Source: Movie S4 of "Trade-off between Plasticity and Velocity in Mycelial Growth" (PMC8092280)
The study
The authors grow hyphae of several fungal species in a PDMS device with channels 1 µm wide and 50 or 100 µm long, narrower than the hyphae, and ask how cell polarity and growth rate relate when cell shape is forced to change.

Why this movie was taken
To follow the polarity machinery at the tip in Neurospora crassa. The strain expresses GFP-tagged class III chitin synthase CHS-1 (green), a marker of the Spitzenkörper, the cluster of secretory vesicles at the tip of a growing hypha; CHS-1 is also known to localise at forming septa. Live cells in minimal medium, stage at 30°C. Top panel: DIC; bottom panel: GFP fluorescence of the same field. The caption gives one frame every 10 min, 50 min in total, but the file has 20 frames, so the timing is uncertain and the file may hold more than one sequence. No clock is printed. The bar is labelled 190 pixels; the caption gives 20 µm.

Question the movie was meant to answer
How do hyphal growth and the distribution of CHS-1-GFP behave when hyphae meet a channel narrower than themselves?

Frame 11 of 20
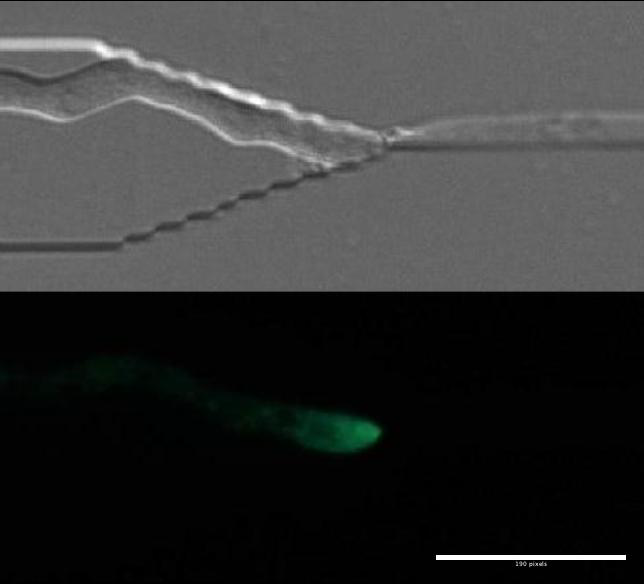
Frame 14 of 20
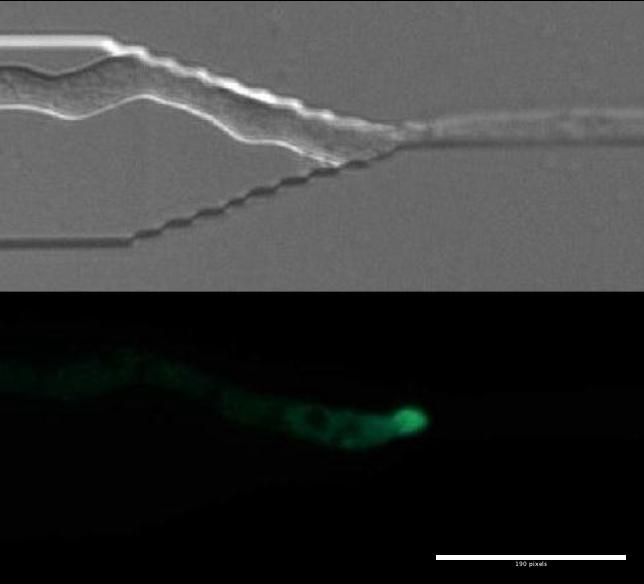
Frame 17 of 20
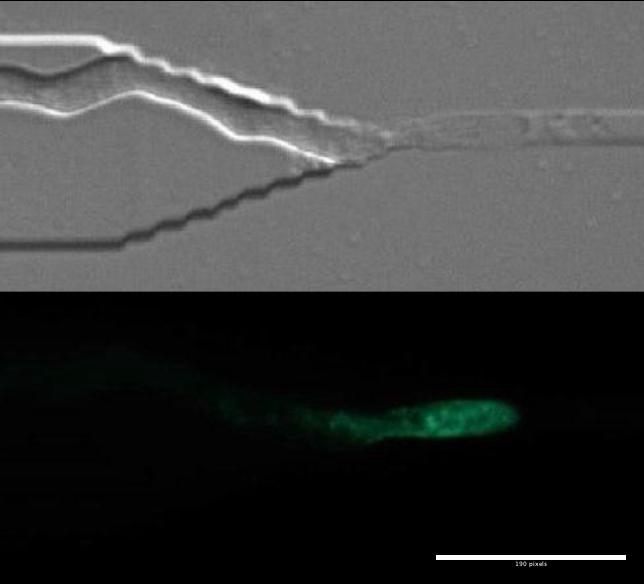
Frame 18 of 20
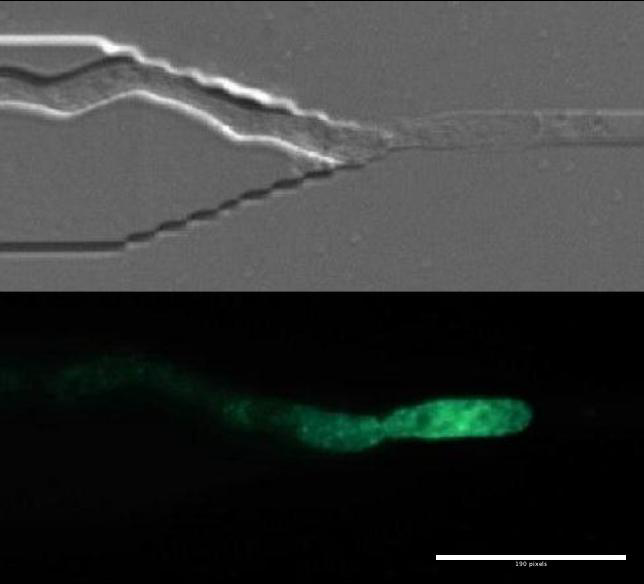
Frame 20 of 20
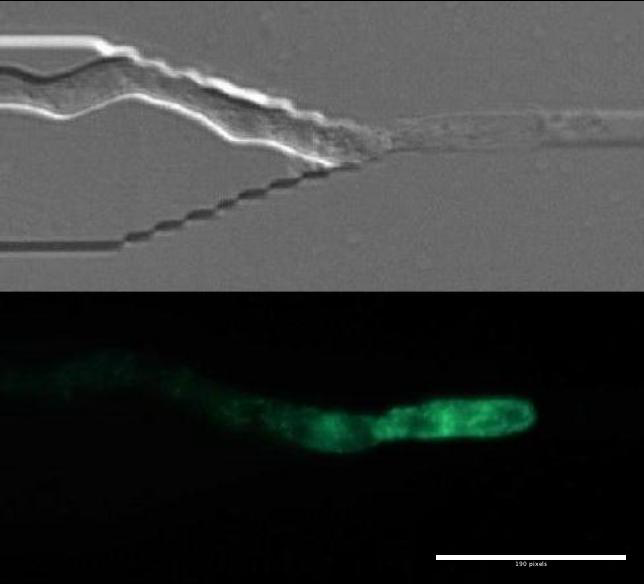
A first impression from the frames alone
The CHS-1 maximum comes loose from the advancing apex and stays at a fixed place in the channel. Seen: in frame 15 a bright CHS-1 patch sits just behind the tip. In frame 16 it lies farther back. From frames 17 to 20 the signal is mottled, and its brightest part stays about 7 µm past the waist while the tip moves about 6 µm farther. Established: CHS-1 in growing Neurospora tips normally travels with the apex as part of the Spitzenkörper. Inference: the vesicle cluster loses its attachment to the apical site, and extension continues for a while without it. Bleaching or defocus could dim the apex but would not easily hold the maximum at a fixed channel position. The movie suggests an order in which focus is lost first and extension fades afterwards.

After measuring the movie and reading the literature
Cell-wall enzyme spreads behind a slowing squeezed tip
In one Neurospora hypha squeezed into a very narrow channel, the wall-building enzyme that normally sits at the growing tip falls behind and spreads out while the tip creeps on a few micrometres and stalls, which is largely what the authors report and interpret.

A growing Neurospora tip carries its chitin synthase CHS-1 in a vesicle cluster just behind the apex. The first reader thought that in the second hypha of this movie the cluster came loose and stayed parked in the channel while the tip grew on. Proving that would need z-stacks, a clock and a second apical marker, which this file lacks. The tests that could be run count against a parked cluster, and the large lag occurs in 1 of 5 hyphae followed.

Part of it is real. After registration on the device walls, the CHS-1 maximum sits 1.1-1.8 µm behind the tip at the channel mouth (frames 11-13), 2.7 µm in frame 15, nearly 4 µm in frame 16, and about 7-10 µm in frames 17-20. The signal in the channel rises overall and is not saturated, so bleaching is not the cause. Frame 16 is defocused in DIC, but the lag starts before it and persists after it.

The 'fixed place' is not supported. The maximum wanders between about 5 and 9 µm past the waist, and in frames 17-19 stands only 8-14% above a mottled plateau. The best-matching pattern even shifts back 2.5 µm between frames 16 and 17. In the reader's favour, the signal's centroid is steady near 8 µm in frames 17-20, but that is also the middle of the filled segment. The tip advances 6.0 µm from frame 15 to 20, only 2.2 µm of it in frames 17-20. Nor is the order resolved: extension drops from 6.4 to 2.2 µm per frame as the lag begins to open, then fades to 0.3.

Elsewhere the lag stays small. In hypha 1 it is 1.6-2.2 µm in frames 4-7. In Movie S5 two hyphae keep their signal at or near the tip, one long after stalling. In Movie S8, at high osmolarity, it stays 1.3-2.7 µm behind the front across the channel, agreeing with Fig. 4G. These two movies exclude a lag of 7-10 µm but hardly one of 2-3 µm.

The authors already report loss of apical focus and dispersion of CHS-1 in channels, coinciding with arrest, absent SPK in 10 of 10 in-channel hyphae. Fig. S1E/F shows this very hypha to 50 min, the axial peak already subapical, though its legend credits Movie S8. Their discussion and Fig. 5 explain it by excess, mislocalised vesicles. In Neurospora meeting obstacles, Spitzenkörper loss with continued extension is also known (PMC6613077).

What remains unplotted is the tail: slow extension while CHS-1 is spread behind the tip, in one hypha. The cause is untested. The redistribution is real; the stationary cluster is not shown.

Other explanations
1. The first reader's reading: one coherent cluster detaches and stays parked while the apex grows on (about 10%; 1 of 5 hyphae at most). For: frames 15 and 16 maxima are only about 1 µm apart while the tip moves 2.2 µm; the centroid is stable in frames 17-20. Against: the maximum wanders 4 µm, shifts back in frame 17, and is nearly flat in frames 17-19. The claimed order, focus lost first and growth fading later, is not resolved, because slowing and lag rise together.
2. Focus or display change (about 8%). For: frame 16 is out of focus in DIC, texture changes after it, gain is unknown, and summed signal doubles between frames 17 and 18. Against: the lag is already 2.7 µm in frame 15, DIC registers well in frames 17-20 (correlation 0.88-1.00), and the large lag lasts four frames.
3. Forming septum or vacuole edges giving local maxima (about 7%, mainly frame 20). For: a transverse band at 7.1 µm in frame 20, voids nearby, and the paper reports septa in channels. Against: the band is about 1.5 µm wide, is seen in one frame, and I saw no DIC cross-wall.

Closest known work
Nearest: PMC8092280 (source, opened): same hypha, same marker, subapical shift and dispersion. Left as new: only the tail after 50 min, in one hypha (frames 16-20).
PMC6613077 (opened, passages): N. crassa in microfluidic devices; on head-on collision the Spitzenkörper shrinks and disappears without retracting longitudinally while the apex keeps extending; in apical branching on agar it retracts and disappears. Same: Spitzenkörper loss under constraint with continued extension. Differs: an obstacle, not a channel narrower than the hypha; seconds, not minutes; ends in splitting.
PMC8262946 (commentary, opened): proposes that excess vesicles accumulate in the squeezed tip; no new data.
PMC8546852 (opened, passages): C. albicans and other fungi, filamentous growth continues but is reduced without a Spitzenkörper; genetic, not confinement.
PMC7275032 and PMC4011870 (not opened, seen as search results): Spitzenkörper assembly; CHS-1 in septum formation.

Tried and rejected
Bleaching: rejected, in-channel signal rises overall. Saturation: none within the hypha. Stage drift: present, up to 12 px across frames 11-20, corrected by wall matching. Persistent single object: lagged profile correlation does not support it. Hypha 1: maximum 1.6-2.2 µm behind the tip in frames 4-7. Repeat in S5: in the middle hypha the maximum stays 3-6 px (about 2-3 µm) behind the fluorescent front in frames 8-31, most of it after stalling (in frame 32 the gap is 10 px, and from frame 33 the front measure is lost in rising background); in the lower hypha the signal travels with the DIC tip in frames 11-14 (by eye). Repeat in S8: with the printed clock excluded, the maximum stays 2-4 px (about 1.3-2.7 µm) behind the front in frames 57-63 as it crosses the channel.
Failed measurements, not used: a check (scale bar captured), a check (S8 part; scale bar captured), S8 part of a check (clock captured), S5 part of a check (script error). A check gives hypha 1 but stopped before hypha 2.

